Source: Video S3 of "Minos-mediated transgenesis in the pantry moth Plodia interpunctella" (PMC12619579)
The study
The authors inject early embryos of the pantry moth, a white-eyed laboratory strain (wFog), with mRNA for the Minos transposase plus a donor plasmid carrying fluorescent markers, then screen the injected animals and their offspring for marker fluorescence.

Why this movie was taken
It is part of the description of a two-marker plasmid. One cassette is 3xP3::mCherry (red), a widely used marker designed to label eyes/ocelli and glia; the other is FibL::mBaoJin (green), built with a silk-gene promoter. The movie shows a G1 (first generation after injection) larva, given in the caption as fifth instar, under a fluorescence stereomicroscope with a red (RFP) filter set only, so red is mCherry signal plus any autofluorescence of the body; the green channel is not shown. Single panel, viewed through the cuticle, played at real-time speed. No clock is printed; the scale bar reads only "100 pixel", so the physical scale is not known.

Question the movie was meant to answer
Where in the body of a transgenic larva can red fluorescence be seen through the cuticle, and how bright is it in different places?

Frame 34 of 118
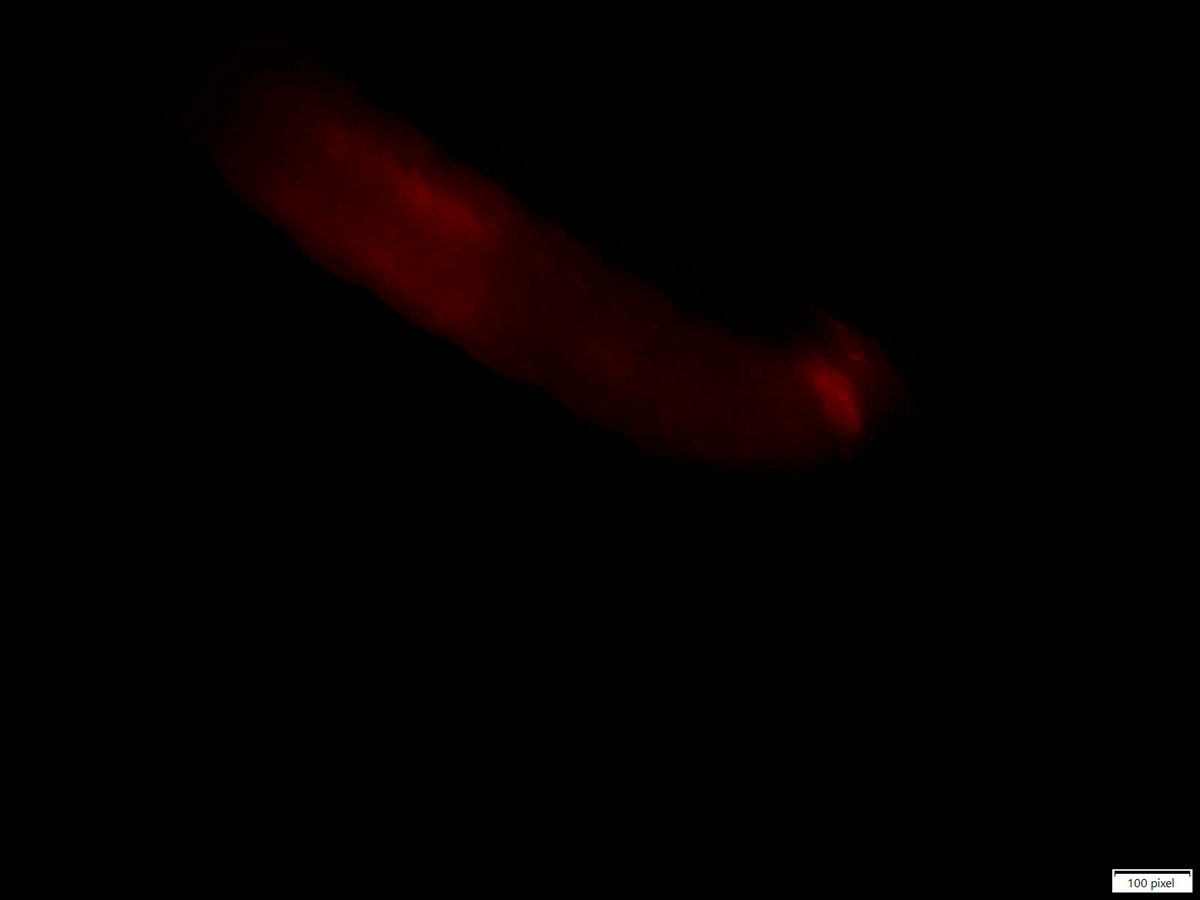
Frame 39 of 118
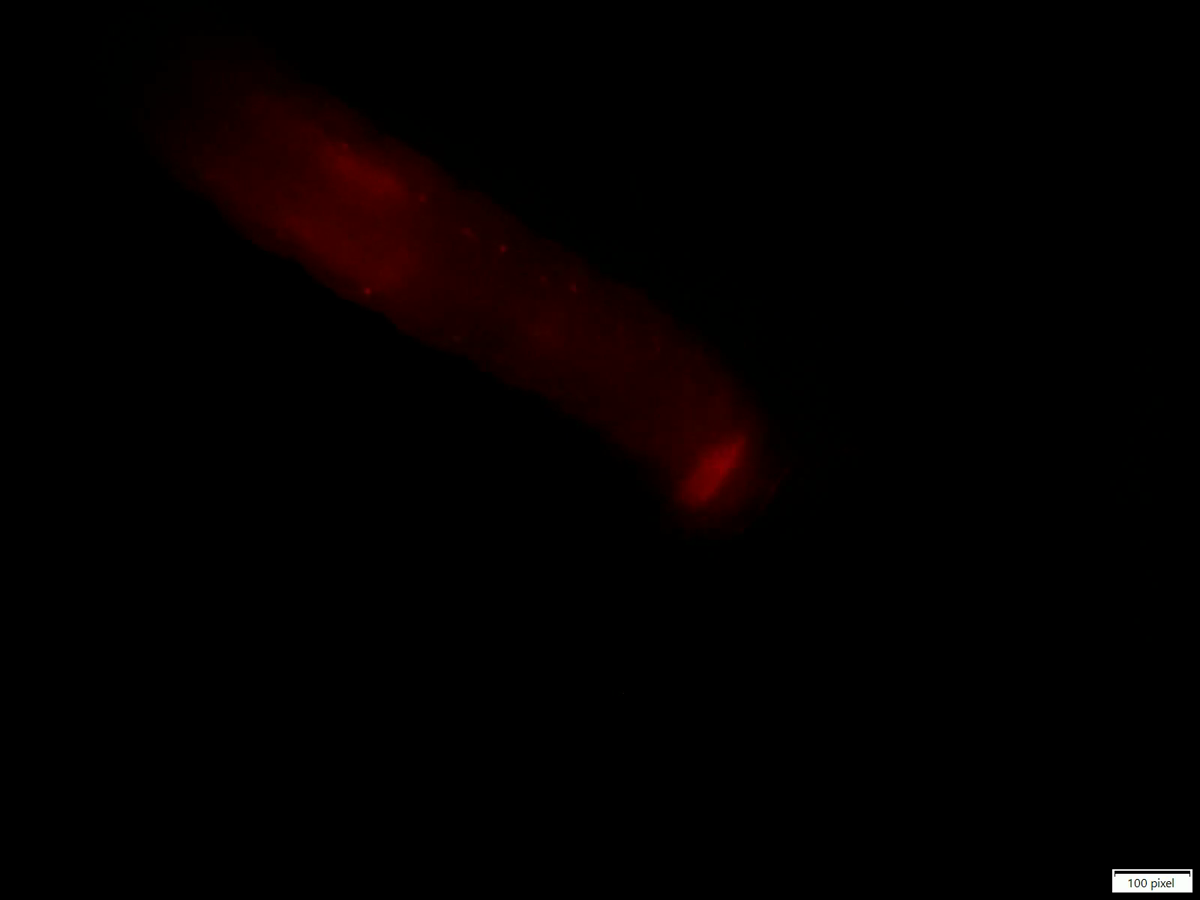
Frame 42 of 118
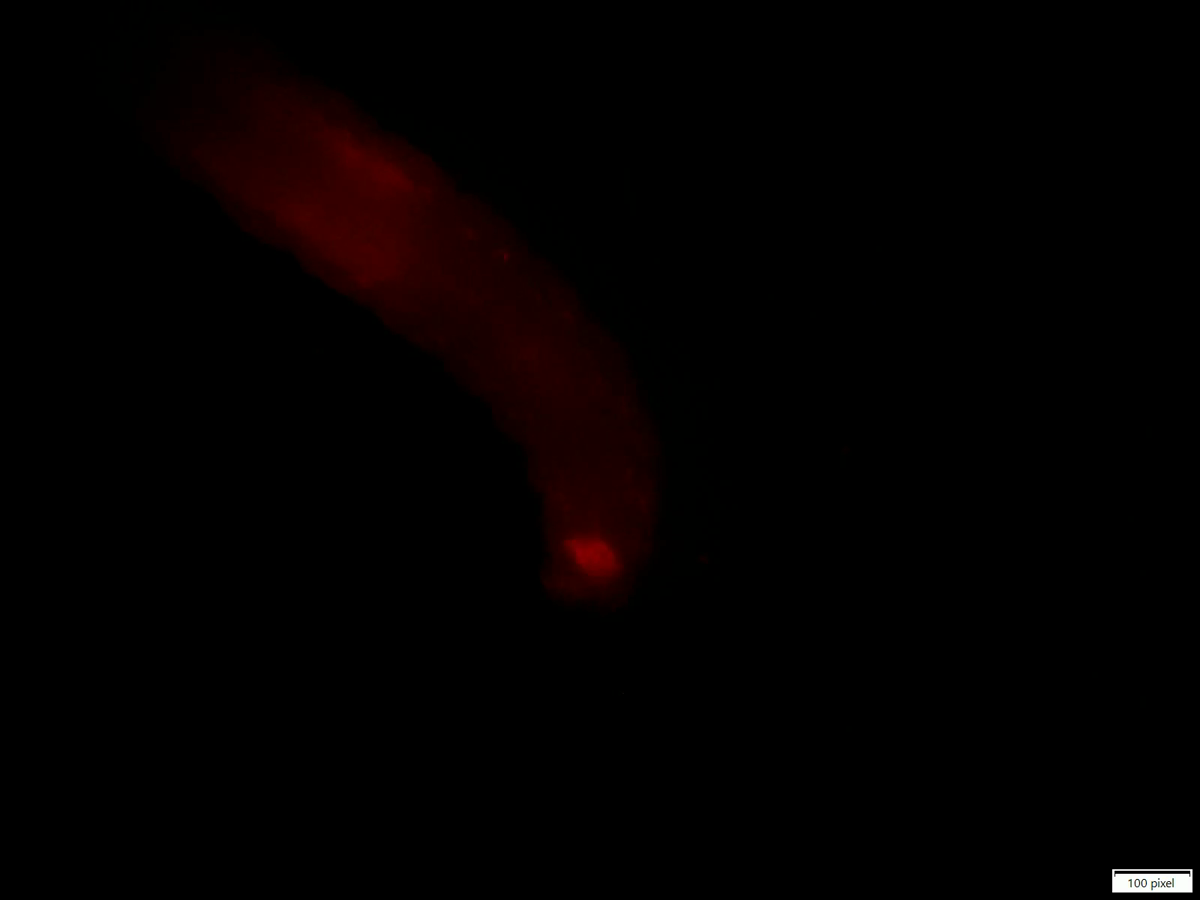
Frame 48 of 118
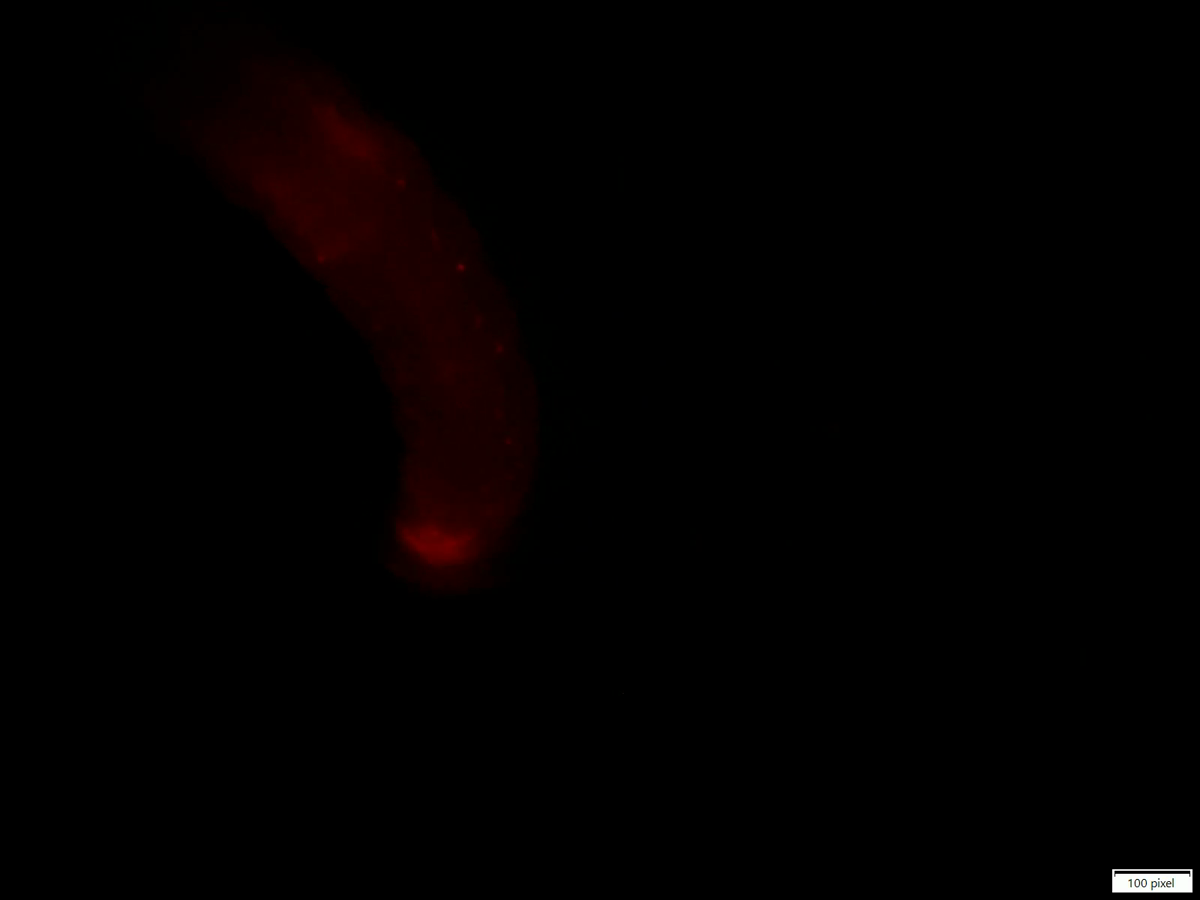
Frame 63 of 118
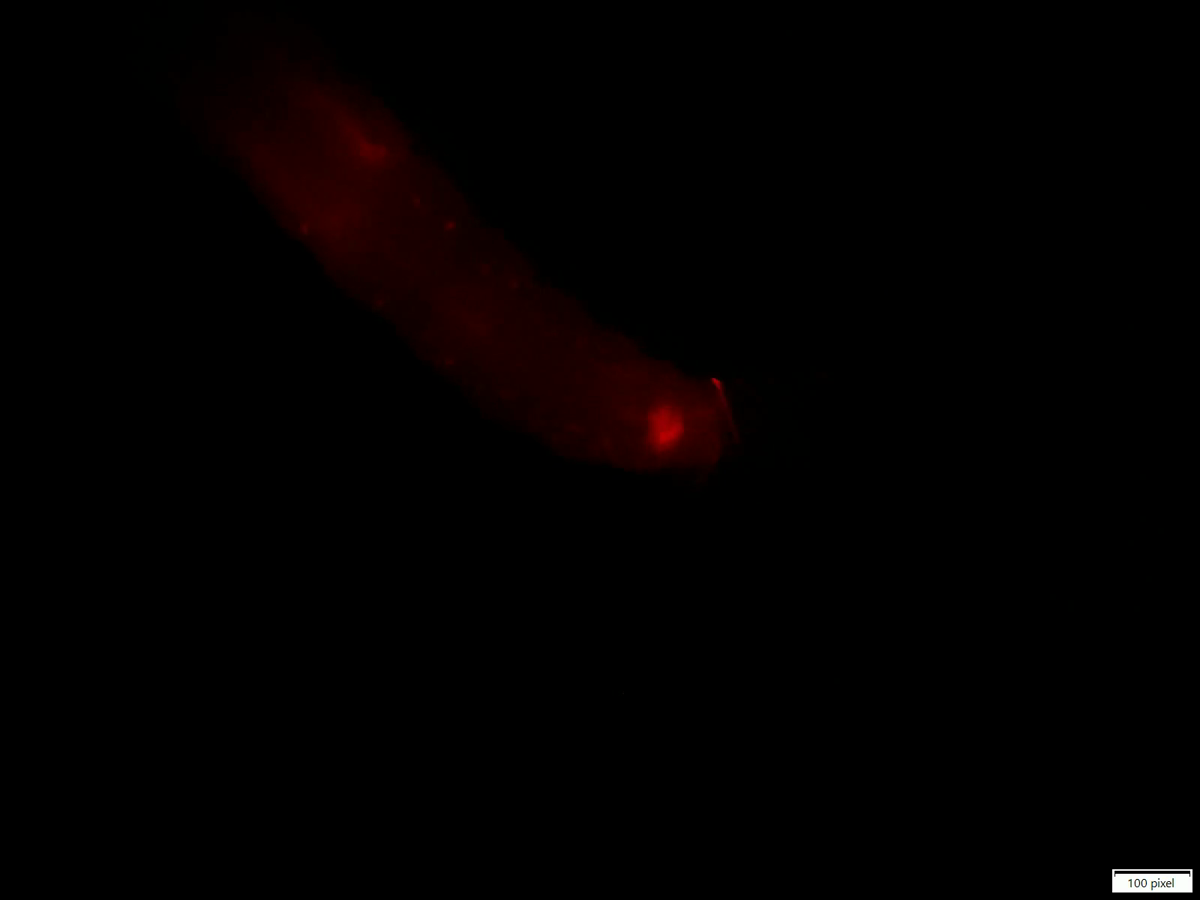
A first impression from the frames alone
Abdominal signal fills the body width and stops at a sharp transverse front, as well as forming a flank streak. Seen: a glow spans nearly the whole body width and ends at an abrupt crosswise edge (frames 27, 31, 74, 77, 104-111). In frame 111 the edge coincides with a step in the body outline, like a fold between segments. A brighter streak lies along one flank within the glow. Established: FibL transcripts in Plodia are confined to the posterior silk glands, and 3xP3 is not meant to work there. Inference: the streak fits a gland in which the FibL promoter acts on 3xP3::mCherry. The full-width glow needs an added explanation: scattered light from both folded glands, midgut or its contents, fat body, or mBaoJin leakage. Two tissues may be superimposed.

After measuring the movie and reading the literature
Red abdominal glow matches the known silk glands
In the one caterpillar filmed in this movie, the red glow that ends at a crosswise edge behind the front part of the body has the same place and much the same shape as the green silk-gland marker, and the authors already report red silk-gland signal and suggest a reason for it.

What could not be tested comes first: no mBaoJin-only larva, dissected gland or non-transgenic fifth-instar sibling was imaged in red in this paper's material, so the identity of the red fluorophore is inferred. The measurements come from one larva.

The first reader described the picture well. The abdomen carries a glow across nearly the whole body width that ends in front at a crosswise edge. In the clearest frames the midline falls about two-fold over 26-42 px on a body some 165 px wide. An aligned step at both flanks and the midline is found in 83 of 118 frames. On every second frame the same search succeeds in 48 of 59 at the front, but only 11 of 53 in plain trunk and 4 of 41 inside the glow. One correction: there are two bands, both flanks standing above the midline in 46 of 59 frames, one much stronger.

The edge looks like a puzzle only if the red movie is seen alone. Video S2 films the silk-gland marker FibL::mBaoJin in one fifth-instar larva and shows paired bands, full-width glow and an aligned front in 88 of 96 sampled frames, at a median 405 px from the head against 401 px in red, assuming equal magnification. Dissection shows that marker confined to the posterior silk gland. So a tube on each flank can give a full-width glow; scattering is the simple reason (inference). Two results fit less neatly: the red middle is relatively dimmer than the green, and the G2 larvae of Video S4 show red streaks with little full-width glow.

The front's position is expected. Micro-CT puts the gland bend at the posterior end of A2, with the posterior gland beside the gut from A3 to A5, and FibL transcripts stop sharply at its boundary. In the single telescoping event of frames 109-112 the front falls on a body fold and looks sharper.

Why the gland is red is less firm. The authors already report it and suggest that the FibL promoter acts on the neighbouring mCherry. 3xP3::EGFP alone shows no gland bands in two first-instar larvae, which fits but is another stage and colour. Bleed-through of mBaoJin would give the same map; the filter makes it unlikely, but mCherry and mBaoJin always occur together in Table 3 larvae. Autofluorescence fits poorly, judged against one uninjected larva.

Conclusion: the observation is real in this larva, the gland interpretation is supported, and it is already in the source paper. Low interest. The useful control is an mBaoJin-only larva in the red filter, or mCherry in situ on a dissected gland.

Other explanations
1. mBaoJin bleed-through into the RFP filter. FOR: mBaoJin is very bright, the map would be identical, and in Table 3 mCherry and mBaoJin always occur together as larvae (e.g. 69/69, 114/114, 94/94), so no larva separates them. AGAINST: filter 540/25 excitation, 620/60 emission excites a green StayGold-type protein poorly (established knowledge). The bright brain in the same image shows mCherry is present but does not test the gland. About 20%, alone or added to mCherry.
2. Autofluorescent gut or food. FOR: food flakes are very bright in red. AGAINST: two flank bands with a dimmer middle (both flanks in 46 of 59 frames); the 1 uninjected larva in red has no transverse front and a darker middle, though its own flanks look somewhat brighter and its stage is not stated. About 5%.
3. Fat body or another second tissue expressing mCherry. FOR: full width; the lab has seen 3xP3 ectopic activity in oenocytes, as segmental belts in 10 of 59 pupae of another line. AGAINST: that pattern is repeated belts rather than two continuous bands; PSG-confined FibL::mBaoJin gives an equally full-width glow. About 5%.
4. Imaging or display artefact. AGAINST: the edge moves with the body and is unsaturated; the same search gives 11 of 53 in trunk and 4 of 41 inside the glow. Under 2%.

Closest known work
PMC12619579 (source, opened) is nearest: same larva and movie; it reports red PSG signal and the cross-activation reading. What is left as new is only a measured description of the full-width glow and front in red, with no new biology.
PMC12661448 (opened by passages): PSG starts at the posterior end of A2 and FibL mRNA has a sharp boundary in Plodia. Same anatomy; no transgene.
PMC9816379 (opened by passages): Plodia 3xP3::EGFP, DsRed and EYFP mark eyes and ganglia; passages read report no gland signal. No FibL cassette.
PMC1525164 (search result only, not opened): insulated piggyBac vectors; a related principle.

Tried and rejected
Red and green profiles differ (midline 0.48 against 0.86 of peak, 4 frames each); filters, exposure, display scaling and possibly larvae differ, so I draw no biology from it. The posterior fade-out cannot tell mCherry from bleed-through, as the red tail is dim and unfocused. Whether Videos S2 and S3 show one larva could not be established. Frame 115's midline fit in a check was discarded; a check returned nothing and was rerun as a check on every second frame. Figure S1's red control could only be judged by eye. Searches for fibroin crosstalk onto 3xP3 markers in Bombyx gave no direct match in titles and abstracts.

